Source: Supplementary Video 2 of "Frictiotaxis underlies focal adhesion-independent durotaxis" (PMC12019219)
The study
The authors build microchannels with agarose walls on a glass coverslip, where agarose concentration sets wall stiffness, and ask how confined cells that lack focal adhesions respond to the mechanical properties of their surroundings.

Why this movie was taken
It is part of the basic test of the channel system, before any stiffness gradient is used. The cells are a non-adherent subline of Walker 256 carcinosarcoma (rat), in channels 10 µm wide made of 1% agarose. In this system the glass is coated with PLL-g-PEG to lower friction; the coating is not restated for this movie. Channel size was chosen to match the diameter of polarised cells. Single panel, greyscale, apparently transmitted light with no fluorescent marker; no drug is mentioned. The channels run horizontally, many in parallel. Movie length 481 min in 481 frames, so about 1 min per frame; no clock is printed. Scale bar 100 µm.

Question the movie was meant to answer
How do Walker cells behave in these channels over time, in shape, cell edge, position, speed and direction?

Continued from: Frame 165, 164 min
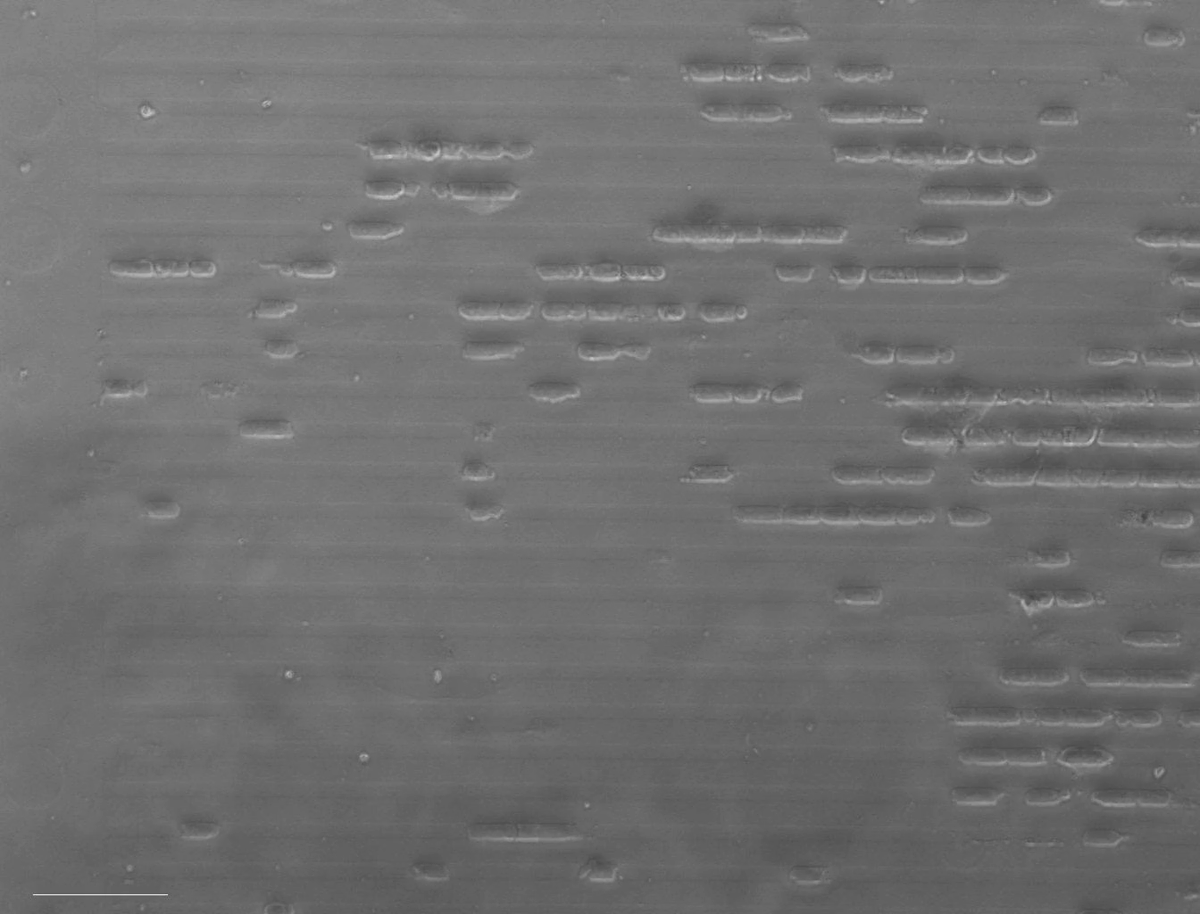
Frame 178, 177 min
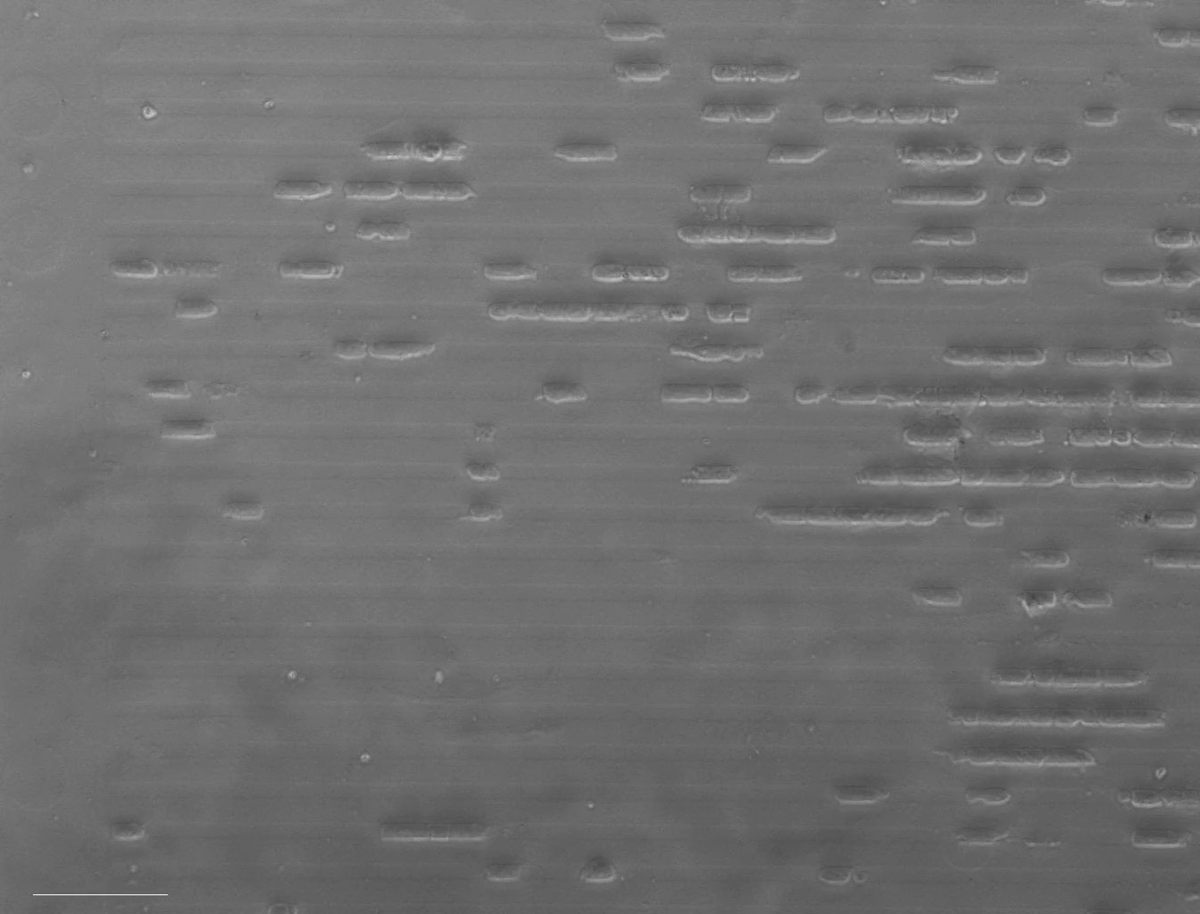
The compressed train in the upper middle has now pushed at least one cell across its wall. A small cap appears in the empty channel above by 173 min, then grows into a capsule about 45 µm long by 177 min, with a boundary inside it that suggests more than one cell and thin strands still tying it to the train. The train meanwhile shortens from about 145 to 117 µm without losing a cell from either end, so the earlier bulge was probably cells squeezing under the agarose. The strands are probably trailing cytoplasm or retraction fibres.

Two cells of the immobile train near the left end turn faint and granular by 176 min, suggesting sudden lysis; failing health could partly explain parked cells.

Elsewhere polarity persists: a topmost cell runs left at about 8 µm/min, and a low train travels left intact at about 5 µm/min. In the left half, two cells approach at 4–5 µm/min and meet head-on; whether they stop or reverse is not yet clear.

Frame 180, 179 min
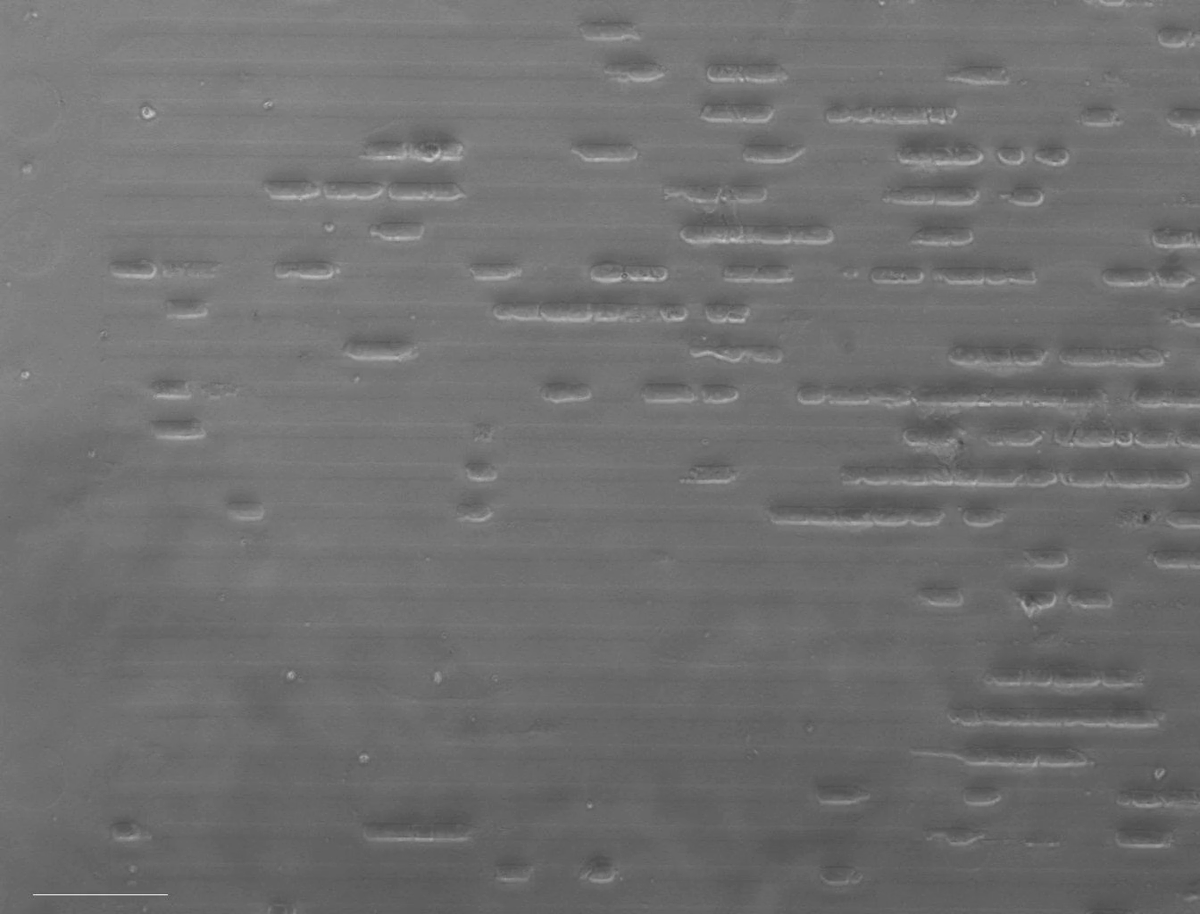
The cells pushed out of the compressed upper-middle train are now extending both ways along their new channel. The capsule lengthens from about 45 to 75 µm in 2 min, with an irregular, narrow left end, while strands still tie it to a train of almost unchanged length. A constriction and a boundary near its middle favour more than one cell body moving apart, although a single cell without a dominant front would also stretch.

The two cells that met head-on in the left half neither bounce apart nor hold their length. They press into one capsule, shrinking from about 75 to 55 µm, and their boundary disappears. Opposed motors squeezing or overlapping the cells is more likely than fusion.

The lowest crowded train throws out a thin process about 35 µm long, its tip advancing nearly 20 µm by 178 min and then pausing. This one has not been filled by the body, so thin extensions need not lead to immediate advance. Elsewhere, single cells run left at 8–9 µm/min, one toward an oncoming cell.

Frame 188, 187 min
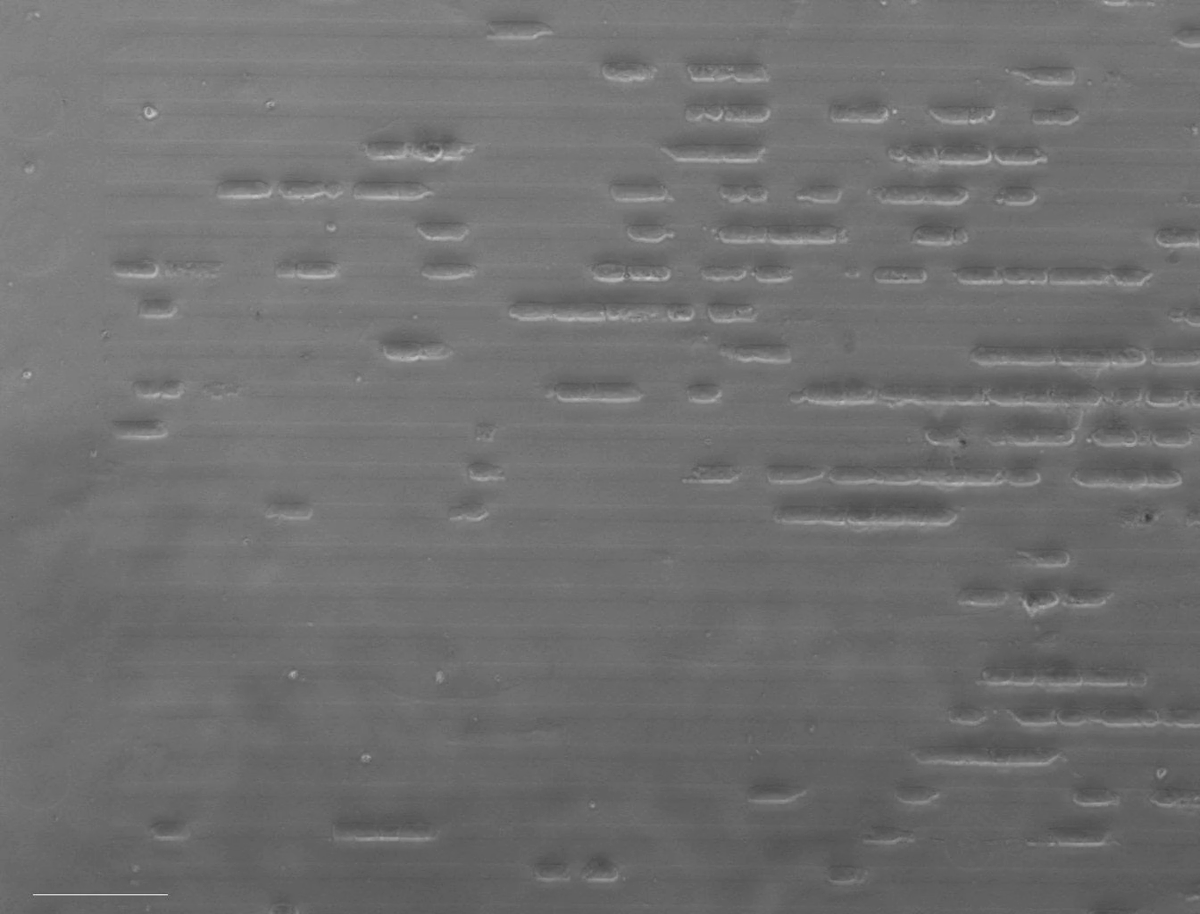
The compressed upper-middle train has relieved its crowding by losing cells into two channels. The extended capsule in the channel above was more than one cell: by 182 min it has separated into three bodies, and by 187 min the right-hand one is leaving at about 8 µm/min while the left-hand one drifts the other way. The middle body holds a strand to the train until about 184 min, then loses it, so the tether was probably a stretched cell part that retracted or broke. The train's left-end cell also thins at a neck and breaks away by 186 min.

The head-on pair now moves right together at about 3 µm/min with a constriction returning, so one motor probably outpulls the other and fusion is less likely. The thin process of the lowest crowded train is filled by 182–183 min as the rear draws in, so it delayed advance rather than failed. Another pair collides head-on by 187 min, its rightward cell having travelled at about 8 µm/min.

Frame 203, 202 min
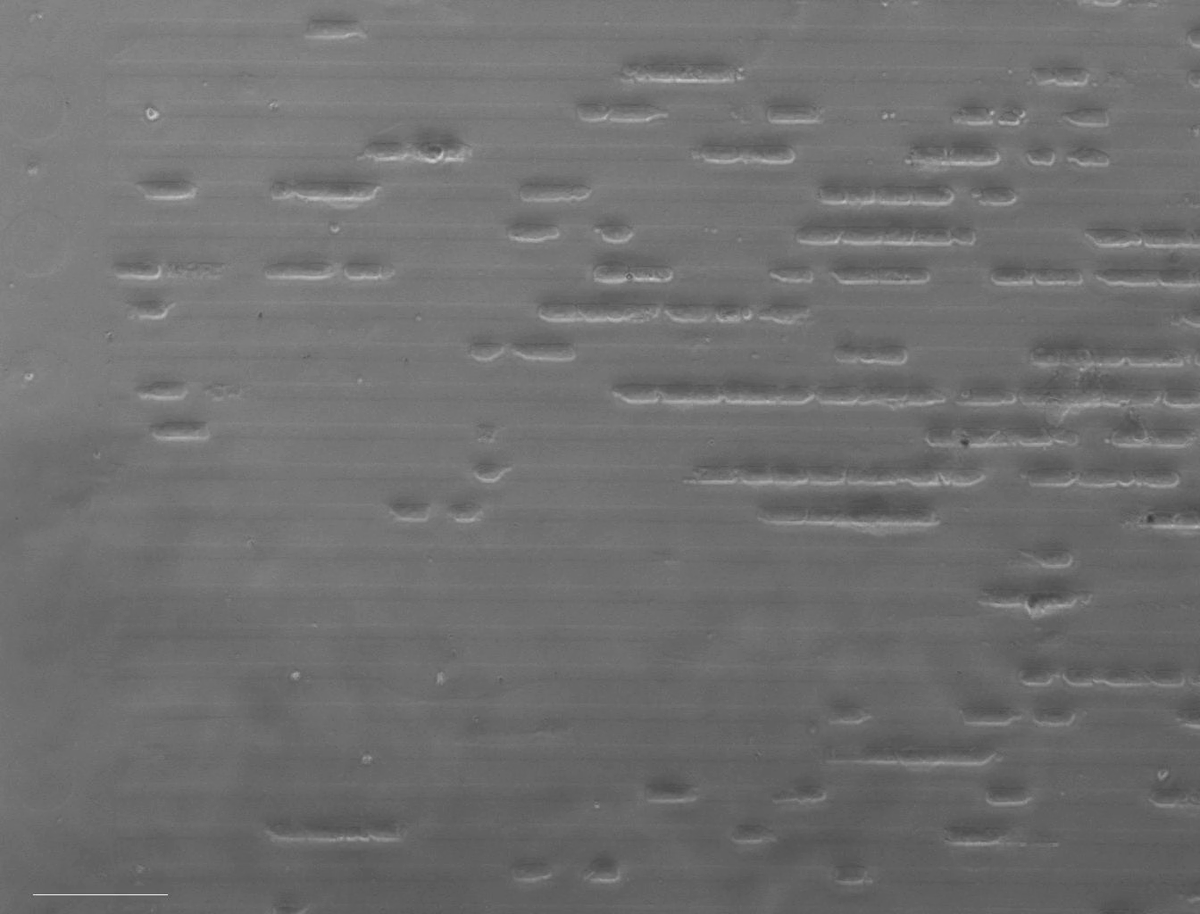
The head-on pair in the left half comes apart as two intact cells, which argues firmly against fusion. Both now travel right: they lengthen with a thin neck by 194 min, shorten, then separate by 200 min, the leader having averaged about 6 µm/min. One cell has probably taken on its partner's direction, so collision can align polarity as well as stop or reverse it.

Crowding is being redistributed. The long right-hand train sheds its left segment by 192 min; that segment moves left while a shorter group moves right, and by 197 min they form a new train that drifts right. Where strands crossed the walls, the lower link disappears and a broad, irregular fan spreads, probably a cell flattening under the agarose.

Thin extensions have different fates. In the lower right, a cell's body moves into its leftward extension and leaves a thin tail; in the upper left, an extension of roughly 30 µm is largely withdrawn. The topmost cell still runs left at about 9 µm/min.

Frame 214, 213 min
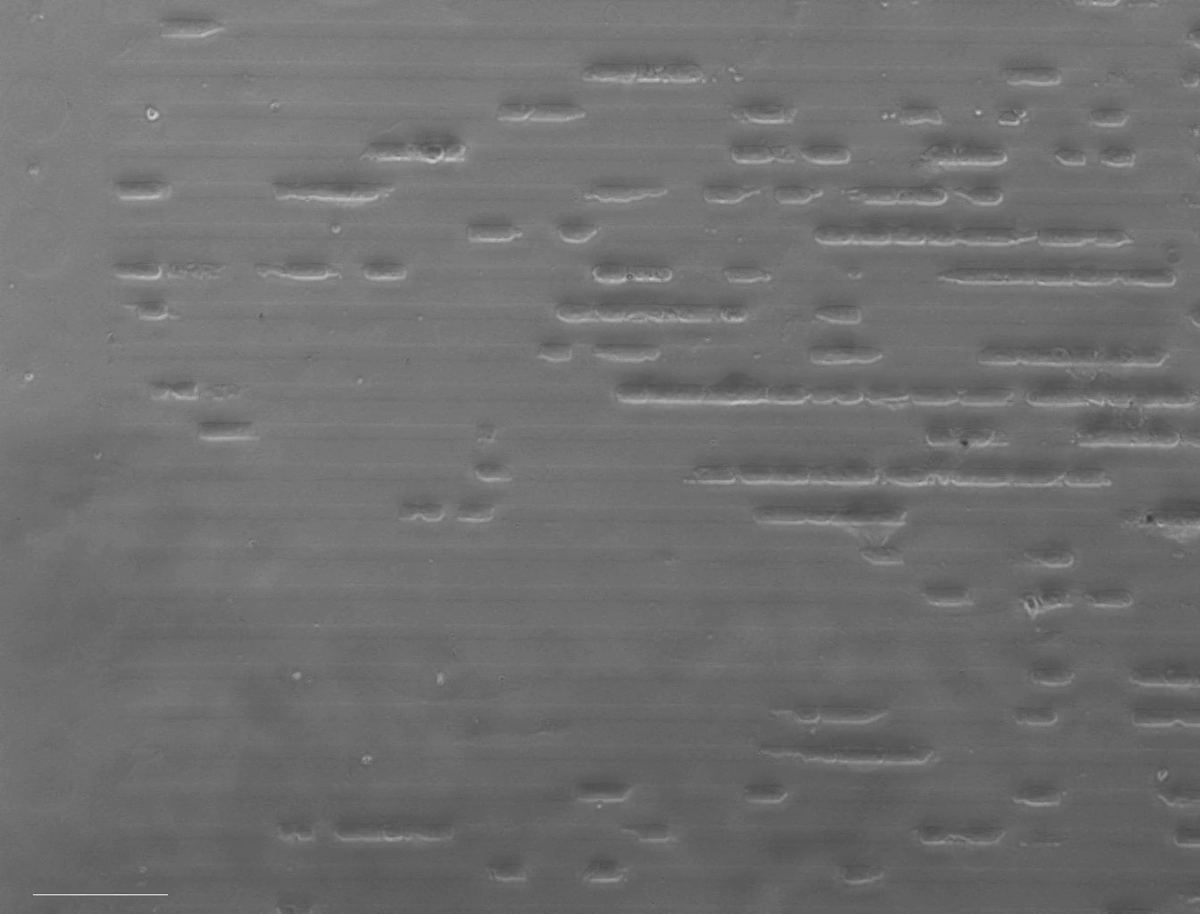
Another compressed train is now losing a cell across its wall, so squeezing under the agarose is a recurrent response to crowding. In the lower middle, a swelling on the train's lower side becomes a triangular fan by 208 min, reaches the empty channel by 211 min and rounds into a capsule about 30 µm long by 213 min. Two strands, probably stretched cytoplasm, still tie it to the train, which shortens from about 130 to 111 µm. By contrast, the broad fan between the right-hand trains is mostly withdrawn, so spreading across a wall need not complete a transfer.

Crowding is also rebuilt. Two rows at upper right close into single trains, one as its left group runs right at about 7 µm/min into others. Elsewhere cells leave a train leftward at about 8 µm/min. The left-half pair, probably the former head-on partners, still both run right at about 5 µm/min, so their aligned polarity persists after contact.

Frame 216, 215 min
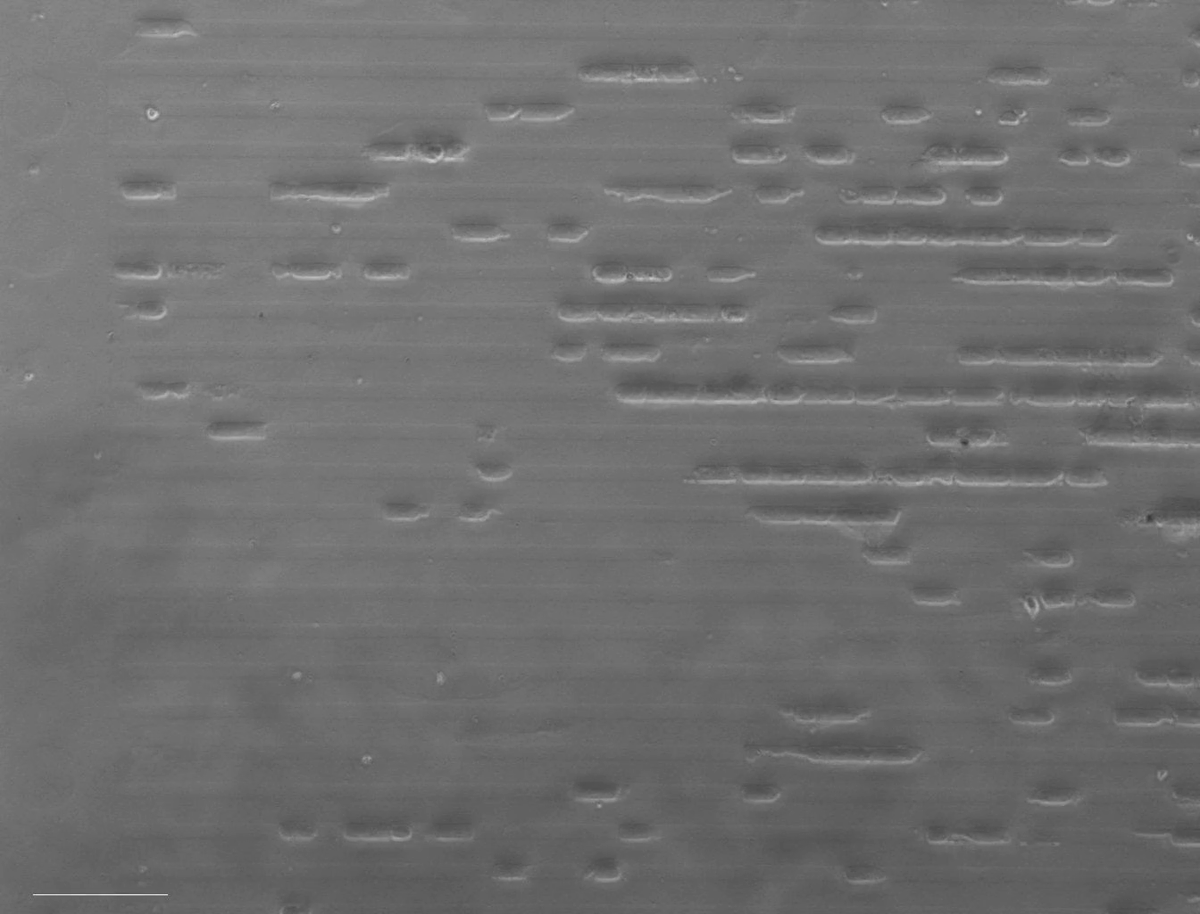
Another head-on collision is under way in the upper middle. Two cells close a gap of nearly 30 µm, touch by 214 min, then shorten together from about 105 to 95 µm as the leftward cell's tapered rear draws in. Blocked fronts with still-contracting rears would compress the pair this way. A third cell follows leftward behind them, so it may join the jam.

Polarity remains cell-intrinsic: cells in adjacent channels near the middle run opposite ways, one left at about 11 µm/min and one right at about 5–6 µm/min, while the topmost cell keeps going left at roughly 10 µm/min. At upper right, one train shortens by about 12 µm as its right end draws in, whereas a lower-left train splits when its right-hand cell leaves at about 7–8 µm/min.

The cell that crossed the wall lengthens from about 28 to 35 µm, still tethered. Its parent train shifts slightly left without shortening further, so escape is incomplete.

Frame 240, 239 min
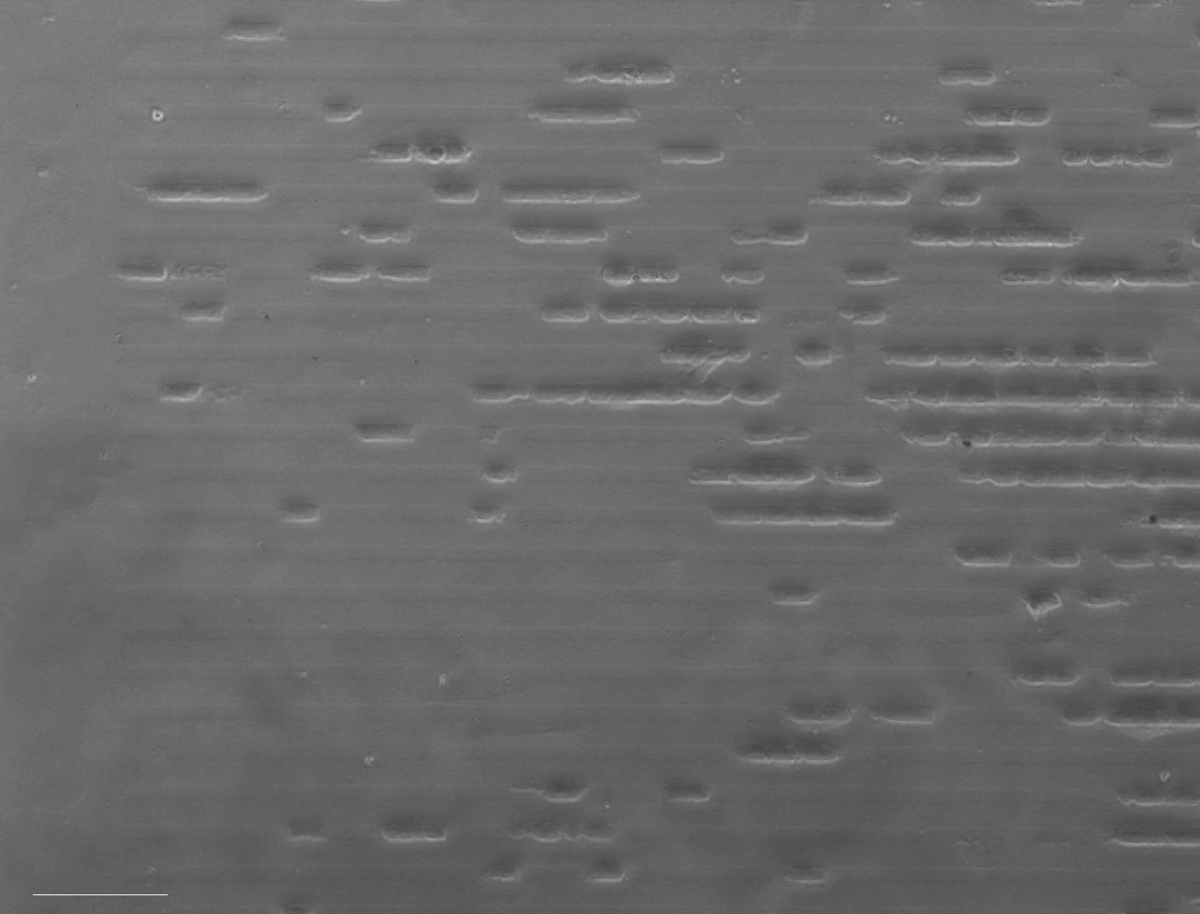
Compression by opposing migration is now ejecting cells repeatedly. In the upper middle, a leftward cell meets the aligned left-half pair, still running right, by 223 min. The group shortens from about 120 to 60 µm by 231 min as it bulges sideways, then fans across the wall to the long train below by 235 min; strands still span the wall, so transfer is unfinished. Lower down, another train bulges upward, a cap appears in the adjacent channel by 233 min, and by 239 min a free cell about 40 µm long is moving left there, so a crossing can be completed within minutes.

The previously tethered cell has escaped: its strands are gone by 223 min and it moves right at about 3 µm/min. Its parent train lengthens from about 111 to 135 µm, probably because compression has eased.

The head-on pair and its follower compress to about 82 µm, then travel left together at roughly 5 µm/min, so the opposing cell has probably repolarised or been pushed along. The topmost runner stalls and shortens at the left channel end by 222 min. A lobe then swells from its former rear, and it returns right at about 7 µm/min, again suggesting that lost confinement triggers reversal.

